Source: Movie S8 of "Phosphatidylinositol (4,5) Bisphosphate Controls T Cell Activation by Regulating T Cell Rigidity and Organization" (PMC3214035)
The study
The authors film primary mouse T cells meeting antigen-presenting cells (APCs), alter the enzymes that make PIP2 or block access to PIP2, and test what this does to T cell shape, protein localization and signaling.

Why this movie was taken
It is the control for the actin experiments, with no change to PIP2. In vitro primed 5C.C7 TCR transgenic T cells expressing actin-GFP are imaged at 37°C with CH27 B cell lymphoma APCs and 10 µM MCC agonist peptide. Only the T cells carry the sensor. The paper describes a DIC image on top and, below it, a top-down maximum projection of 21 fluorescence planes (1 µm apart) in false color, blue low to red high. The two frames checked show only a grey DIC image, so the fluorescence panel may be absent from this file. Images were taken every 20 s; 46 frames would be about 15 min. No clock, scale bar or cell labels are visible.

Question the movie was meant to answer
How do the T cell's shape, its contact with the APC and, if fluorescence is visible, its actin distribution behave over time?

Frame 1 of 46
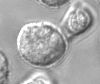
The system is a CD4 T cell meeting an antigen-presenting B cell. The large, round, granular cell is probably the CH27 lymphoma cell, and the smaller, elongated cell touching it is probably the 5C.C7 T cell; size and shape are my only basis, because nothing is labelled. CH27 cells display MCC peptide on MHC class II, which the 5C.C7 receptor recognises. In such couples, receptor signaling is known to drive Arp2/3-dependent actin polymerisation at the interface, so the T cell stops crawling and spreads against its partner. PIP2 in the membrane helps organise this by anchoring and regulating actin-binding proteins and by feeding phospholipase C and PI3K. Here PIP2 is left alone, giving the baseline for the altered cells.

The T cell is already polarised, extending a smooth, organelle-poor front to the B cell surface while its granular body, probably including the nucleus, lies behind. The contact covers only a small part of the B cell, whose outline stays round, so this looks like an early or just-forming couple, although one frame cannot date it or show that signaling has begun. Only DIC contrast is present, so actin must be inferred from shape.

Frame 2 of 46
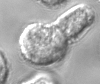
The T cell has gone from touching the B cell to being tightly coupled to it, within about 20 s if the stated frame interval holds. Its tapering front has become a broad, straight-sided column nearly as wide at the contact as along the body, and the B cell's sharp rim has disappeared where the two meet, so their outlines now run together. Granular cytoplasm reaches close to the interface that was organelle-poor before, as though the cell body has been drawn in behind the spreading front; a focus change may account for some of this texture, but not for the new outline.

Spreading this fast probably reflects receptor- and integrin-triggered actin polymerisation pushing membrane over the partner, with LFA-1 adhesion holding it there. Small knobs at one edge of the contact could be ruffles or blebs. A small lobe at the T cell's far end is probably a remnant uropod, suggesting that the migratory front-to-rear axis now points into the synapse.

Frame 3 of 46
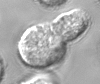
The T cell is now pulling itself in against its partner, trading its crawling shape for a compact one. Its straight column has shortened and become broader and rounder, its far end has moved toward the B cell, and the small rear lobe is no longer distinct. This supports my reading of that lobe as a uropod being resorbed. The contact is kept and perhaps slightly wider, so the cell is consolidating its attachment, not letting go.

Such rounding is expected of the TCR "stop signal": in other T cells, calcium entry halts migration, while actomyosin tension at the rear draws the body toward the integrin-anchored interface. Calcium and myosin are not visible here, so that link is a guess.

The knobs beside the contact have gone, as short-lived ruffles or blebs would. A notch now separates the cells on both flanks. A smooth patch on the B cell side could be a T cell lamella lying over it, or simply B cell cytoplasm at a new focus.

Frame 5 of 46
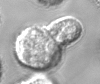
The T cell now holds a steady synapse while the rest of its body settles into a rounded shape. A thin, nearly straight boundary runs between the cells from one flank notch to the other. It sharpens first and then persists while contact width barely changes, so the fast spreading phase appears to be over. Probably peripheral actin polymerisation and integrin adhesion now balance cortical tension in both cells. The line looks straight only at DIC resolution: in the same kind of couple, electron microscopy shows T cell and APC membranes deeply undulating and interdigitated during the first two minutes [PMC4523204]. A small protrusion at one notch came and went within about 20 s, so the T cell edge may still be probing.

The T cell's far end is smoothly domed, with no uropod. A curved boundary in its rear half may be the nucleus, leaving granular cytoplasm toward the contact, where organelles are known to gather as the centrosome reorients; that move is not visible here.

The smooth patch remains on the B cell's side of the boundary, so my T cell lamella suggestion now looks unlikely.

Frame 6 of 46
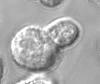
The T cell and B cell now move as one body, so the synapse is firm enough to keep them together. Both shift the same way over this interval, toward the B cell's free side, while the cell above does not clearly follow. The flank notches travel with them and the contact stays about as wide, as expected if integrin adhesion coupled to cortical actin holds the pair. This shows attachment, not force: neighbouring cells also wander between frames, and whether the T cell pushes, the B cell pulls or fluid carries both cannot be told from DIC.

The T cell's far end rounds further, continuing the compaction and showing no new uropod.

The straight boundary is now replaced, especially near one notch, by a granular, less distinct zone. The T cell may be ruffling or pressing into the B cell there, but the B cell's granules also look rearranged, so rotation or a new focal plane could explain it. My earlier steady reading therefore holds for the attachment, but not securely for the interface's shape.

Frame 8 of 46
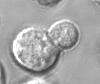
The T cell has finished rounding up without giving up its synapse. Its body shortens along the axis pointing into the B cell and widens across it, step by step, until the elongated dome is almost a sphere. The contact stays about as wide throughout. This is what even cortical tension over the free surface would produce once front-to-rear polarity is lost, with adhesion resisting at the interface; the even actomyosin cortex is my inference. The T cell's far end hardly moves while the contact shifts toward it, so this step is compaction more than the joint travel seen before.

A nearly straight boundary again runs from notch to notch, so the granular zone was probably a transient or focal effect, not lasting invasion of the B cell. Refractile granules persist on the T cell side near one end of the contact. They could be organelles gathered by a reoriented centrosome, but DIC cannot identify them. Small knobs reappear at that same notch, suggesting that the synapse edge still ruffles or blebs.

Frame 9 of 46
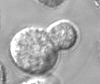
The T cell keeps its grip on the B cell while staying almost spherical, so rounding has slowed and the synapse is now being held more than built. Both cells again move together toward the B cell's free side while the cell above shifts the other way. This repeats the earlier joint travel and fits a firm attachment, probably LFA-1 anchored to cortical actin, although moving together does not show that the contact bears force. What moves the pair remains unknown.

The notches persist on both flanks and the contact stays about as wide, but the boundary between them has blurred and granule texture has changed throughout the B cell. A new focal plane or B cell rotation explains that better than sudden invasion by the T cell.

The refractile granules beside the contact are no longer distinct, which weakens my suggestion of organelles gathered by the centrosome. The knobs at that notch have also gone, consistent with short-lived ruffles or blebs. No new front or uropod appears, so the T cell shows no sign of resuming crawling.

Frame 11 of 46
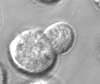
The T cell appears to be enlarging its synapse again, settling more broadly against the B cell instead of simply holding on. The flank notches move apart by roughly a fifth, mostly by the next frame, and the wider spacing then persists. The T cell's free end moves toward the B cell while the B cell's opposite side barely shifts, and the T cell becomes more of a flattened dome than a sphere. This corrects my reading that synapse building had largely ended.

Renewed actin-driven spreading at the contact edge, secured by LFA-1 adhesion, could widen the interface; a softer cortex in either cell would make the same flattening easier. The gain is modest, and thicker shading around the B cell suggests a focus change, so part of it may be optical.

Beside one notch the B cell surface looks bulged, but a ring-shaped optical blemish fixed in the field overlies that spot, so it is not evidence that either cell pushes out there. Most of the widening is at the opposite notch, clear of the blemish. The T cell still shows no uropod or leading edge pointing away.

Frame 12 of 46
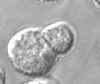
The T cell keeps its broadened synapse and seems to extend it a little further along one flank. Its edge there reaches farther along the B cell while its free end stays put, giving a lopsided dome instead of a sphere. Local actin polymerisation at that margin, held by new LFA-1 bonds, would produce this one-sided spread, though the gain is small and focus has shifted. A nearly straight boundary again runs between the notches, so the membranes still meet along a face that is flat at this resolution, with no sign of the T cell pushing deeply into its partner.

The B cell's outline expands slightly away from the contact, which could be recoil, rotation or a new focal plane. Its shoulder beside the spreading flank now has a smooth, continuous rim running up to the T cell, as a B cell surface pressed close to its partner would. A smooth, granule-poor area shows inside the B cell near the opposite notch; it is probably nucleus or cleared cytoplasm, but DIC cannot identify it. The T cell forms no new uropod.

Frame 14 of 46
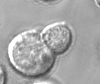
The T cell keeps its synapse but now rounds its face into the B cell, so the interface is no longer flat. The straight boundary gives way to one that bows gently toward the B cell and stays bowed. The notch on one flank deepens as the adjoining B cell surface recedes, and the contact gives back part of its recent gain in width. The T cell also loses its lopsided dome and becomes nearly round, so the one-sided spread I described last time was short-lived or partly focal.

Cortical tension in the T cell, perhaps with actin pushing at the contact, probably presses its face against a more yielding B cell. Sharper rims show that focus moved too, so the depth of indentation is uncertain.

A few contrasty granules appear just inside the T cell beside the contact. They could be organelles gathering there, but the edge of a fixed optical blemish crosses this spot and DIC cannot show a centrosome, so the evidence is weak. The B cell's smooth area persists, favouring a real internal structure.

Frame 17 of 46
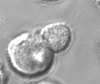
The T cell keeps its synapse with little change while its partner's surface beside one notch recedes. The B cell's rim there draws slightly inward, away from the T cell, and becomes less distinct, leaving a wider gap at that notch. Slight relaxation or rotation of the B cell would do this, and shifting focus adds to it. The faint, rounded, smooth shape in the gap is not a bleb or lamella of either cell: it is part of an optical ring fixed in the field, which already overlay the B cell before the gap opened.

The attachment does not spread: contact width stays similar or shrinks slightly, and the T cell remains compact with no new front or uropod. The inward bow holds at first, then blurs into granular texture, so its depth remains uncertain.

A highly refractile patch appears suddenly in the B cell beside its smooth area. With focus shifting, it more likely reflects a nuclear edge, vacuole or surface fold than something newly made. The T cell's granules also become less distinct, again weakening the evidence for organelles gathering at the synapse.

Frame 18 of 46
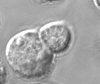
The T cell again meets its partner across the full width between two notches, as the B cell's shoulder regains a smooth, rounded rim against it. Granular cytoplasm lies beneath that rim, and the gap beside the notch has narrowed. The B cell surface may have relaxed back toward the T cell, but focus changes more here than in almost any other interval, so much of the recovery could be optical.

The T cell's free end stays in place while its edge at that notch reaches slightly farther along the partner. A distinct boundary returns, bowing gently toward the B cell, so the earlier slight loss of contact width was probably local and reversible. LFA-1 adhesion and cortical actin could hold the remaining contact while the edge recovers.

The B cell's highly refractile patch is replaced by a paler, smooth wedge beside the opposite notch, supporting a fold or nuclear edge seen at another focus. The T cell remains compact, with no uropod or new front.

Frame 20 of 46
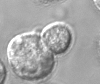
The edge of the synapse shifts again where the B cell's shoulder meets the T cell. The shoulder first draws back, and a dark seam separates it from the T cell at that notch; the seam then becomes less distinct while the shoulder stays lower. The recovery I described last time was therefore temporary or partly focal. Weak adhesion at this margin would let B cell cortical tension round its surface away from the T cell. The smooth, rounded shape in the notch is again the fixed optical ring, so it does not show membrane blebbing.

The T cell rounds up slightly more and the contact narrows a little at this edge, while the rest of the boundary holds and looks straighter. Adhesion in the interior of the contact, probably through LFA-1, thus tolerates a shifting margin. The T cell still forms no uropod or new front.

The B cell's pale wedge fades into granular cytoplasm, which a focus change or rotation explains best.

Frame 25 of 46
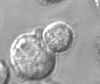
The T cell keeps its synapse, but its grip is narrowing at the unstable flank. Its rim now runs sharp and convex past that notch, so the membranes meet mainly nearer the opposite notch. The notches have drawn closer step by step, so this looks like a gradual change and not only a focal one. Cortical tension is probably outcompeting adhesion at this margin, while LFA-1 bonds may hold the rest; changing focus makes the exact loss uncertain.

The B cell's shoulder stays low, and a narrow seam now lies between it and the T cell's rim. The rounded outline above the shoulder is the fixed optical ring: it keeps its place while both cells move, so it gives no evidence of a growing bleb.

A faint thread off the T cell's free side could be a filopodium or retraction fibre, but no broad front or uropod forms. The neighbouring cell beside the B cell shifts in the same direction as the pair, so this movement may be drift and not load transmitted through the synapse.

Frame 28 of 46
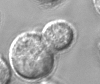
The T cell appears to regain some hold at the unstable flank, although part of this may be focal. Its sharp, convex rim beside the B cell gives way first to granular continuity between the cells, and this persists as the seam closes into a simple notch. LFA-1 bonds and local actin polymerisation could be re-zipping the margin, although a clear focus change in the last step makes the gain in contact uncertain.

The B cell's shoulder is nearly unchanged in height, with granular cytoplasm filling a rounded surface up to the T cell. The B cell cortex there therefore seems steady, and closure of the seam needs no large movement of the partner.

The B cell's refractile patch fades, as a fold or nuclear edge would on leaving focus. The T cell stays nearly spherical and its faint thread is lost, with no new front or uropod, so it shows no sign of leaving.

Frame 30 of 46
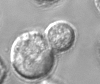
The T cell is again losing hold at the unstable flank, so the re-zipping I described last time was brief or mostly focal. A seam and distinct boundary appear first, then the T cell's rim sharpens into a convex arc running down toward the opposite notch, where the firmest contact seems to remain. The T cell is now almost a complete sphere. Cortical tension is probably peeling the margin away while LFA-1 bonds nearer that notch resist. Focus has changed, and close membranes along the boundary could still adhere, so the loss of contact is uncertain.

The pair shifts slightly toward the T cell's side while two neighbours move the other way, so the cells remain attached despite the narrower contact; this does not measure how much force the attachment bears.

In the B cell, pale, smooth patches emerge beneath the free surface; they could be vacuoles or surface folds. Its smooth wedge beside the firmer notch returns, favouring a lasting structure that moves in and out of focus. The T cell forms no new front or uropod.

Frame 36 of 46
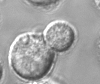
The T cell keeps its synapse over about two minutes without spreading or letting go, so the peeling I suggested last time did not progress. The notches stay close together, at the narrowest contact so far, while the boundary blurs into granular texture, sharpens and blurs again. The T cell remains nearly spherical, with no uropod or new front. Cortical tension and adhesion, probably through LFA-1, seem close to balance, with the most continuous contact still near the firmer notch.

The B cell changes more. Its shoulder gradually fills out toward the T cell and ends squared off, with a dark line between them, so closeness there need not mean adhesion. A rounded, ring-edged body now stands out near the earlier pale patches, favouring a vacuole over a fold. A smoother zone away from the synapse, repeatedly visible, may be the nucleus, with granular cytoplasm nearer the contact.

Neighbours shift the same way as the pair, so this movement is probably drift.

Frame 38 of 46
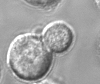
The T cell holds its synapse with almost no change in shape, staying close to a sphere with no uropod or new front. The two notches stay about as far apart, so the balance I proposed between cortical tension and adhesion still fits. The dark line between the cells now runs farther toward the firmer notch, with a thin, smooth band on its T cell side. That band could be an organelle-poor, actin-rich T cell margin or a narrow gap at this focus; DIC cannot tell which, so it is not evidence of detachment.

The rounded outline over the B cell's shoulder becomes clearer, but it is the fixed optical ring, uncovered as the shoulder sinks slightly, and not membrane swelling from either cell.

The B cell's ring-edged body fades to a faint trace within about 20 s, which weakens my vacuole reading, though a vacuole could simply leave focus. The cell above moves with the pair, so this is again probably drift.

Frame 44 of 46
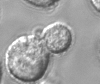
The B cell now changes shape more than the T cell: it loses its round outline and tapers toward the synapse. A groove cuts into its shoulder early in this interval, then deepens and persists, setting off a segment next to the T cell. Its opposite flank straightens more gradually, leaving the body narrower and pear-shaped. Uneven actomyosin contraction in the B cell cortex could produce this, as could T cell traction through LFA-1 drawing its partner out. The groove could also be the edge of a T cell lamella lying over the B cell, which only the actin sensor could settle.

The T cell stays compact, with no uropod. In the last step its rim flattens toward the formerly unstable notch, where granular texture now joins the cells, while a convex edge appears at the other. My "firmer notch" may therefore no longer be the main attachment. That is uncertain, because focus also shifted and the fixed optical ring overlies the notch and part of the shoulder segment.

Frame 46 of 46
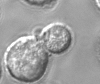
The B cell smooths its surface again while the T cell may renew its reach at the formerly unstable notch. The groove in the B cell's shoulder narrows first and is gone about 40 s after my last note, leaving one continuous rim, so it was a reversible fold and not lasting division of the cell. Relaxation of a local actomyosin contraction would fit, as would withdrawal of an overlying T cell lamella.

The T cell's edge appears to taper slightly farther toward its partner, with a smoother, granule-poor zone behind it. A small actin-driven protrusion would look like this, but the fixed optical ring crosses the notch and may supply part of the tapered edge and smooth zone, so confidence is low. A small knob sharpens at the other notch, clear of the ring, perhaps a ruffle or bleb.

The T cell ends compact and still coupled, with no uropod: early spreading gave way to rounding and sustained attachment through a contact narrower than at its widest. Without visible actin-GFP, its actin distribution remains unanswered.

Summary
A CD4 T cell (identified by size and shape) recognises peptide–MHC on a B cell, and receptor signaling is known to redirect its actin machinery from crawling to building a synapse. At 0 min, assuming 20 s per frame, the T cell was elongated with a narrow front on its partner. By about 0:20 this had become a broad contact, and by 0:40 the far-end lobe, probably a uropod, was no longer distinct; in the same kind of couple the uropod is largely limited to the first minute [PMC4523204]. The T cell rounded up by about 2:20 while keeping an interface that looks flat in DIC. The contact widened modestly to a maximum near 3:40, and its face bowed into the B cell near 4:20. It then narrowed gradually, by roughly a quarter to a third, to a minimum near 10:20–11:00, and recovered slightly. The cells stayed coupled to 15:00, and late on the B cell tapered and briefly folded. Adhesion, probably LFA-1 linked to actin, seems to have balanced cortical tension. The T cell formed no new uropod or broad front away from its partner.

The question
The movie answers this partly. The shape answer is clear: the T cell changes from elongated (frame 1) to broadly attached (frame 2) to nearly spherical (frame 8), and stays compact through frame 46. The contact answer is fairly clear: it broadens within about 20 s, is widest near frame 12, narrowest near frames 32–34, and lasts to the end at about 15 min. Its exact width is uncertain because focus shifts and because an optical ring fixed in the field overlies one notch; the smooth, bleb-like lobe there belongs to that ring and not to either cell. The actin question is not answered, because no fluorescence panel is visible; actin accumulation at the interface cannot be inferred from shape alone. One couple also cannot show what is typical of unaltered T cells.

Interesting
1. The T cell's contact shrinks after about 3:40 without any sign of leaving. Peripheral adhesion may weaken as the first spreading signal fades, or cortical tension in the rounding T cell may rise. I am fairly confident of the direction, less so of the size. 3D membrane imaging with actin and LFA-1 labels, and LFA-1 or myosin inhibition, would separate these.

2. One flank of the synapse seems to lose and regain close contact while the attachment holds (about 8:00–10:00). Adhesion may be weaker there, or the margin may be probing for antigen. Confidence is low because of focus changes and the overlying optical ring. Refocused 3D imaging with the couple in a clean part of the field would test whether it is real.

3. The B cell tapers toward the synapse and a shoulder groove forms, then vanishes (from about 13:00, gone by 15:00). T cell traction or B cell contractility could cause this. The shape change is fairly secure; the cause is a guess. Inhibiting myosin in one cell type at a time, or measuring traction, would separate them.

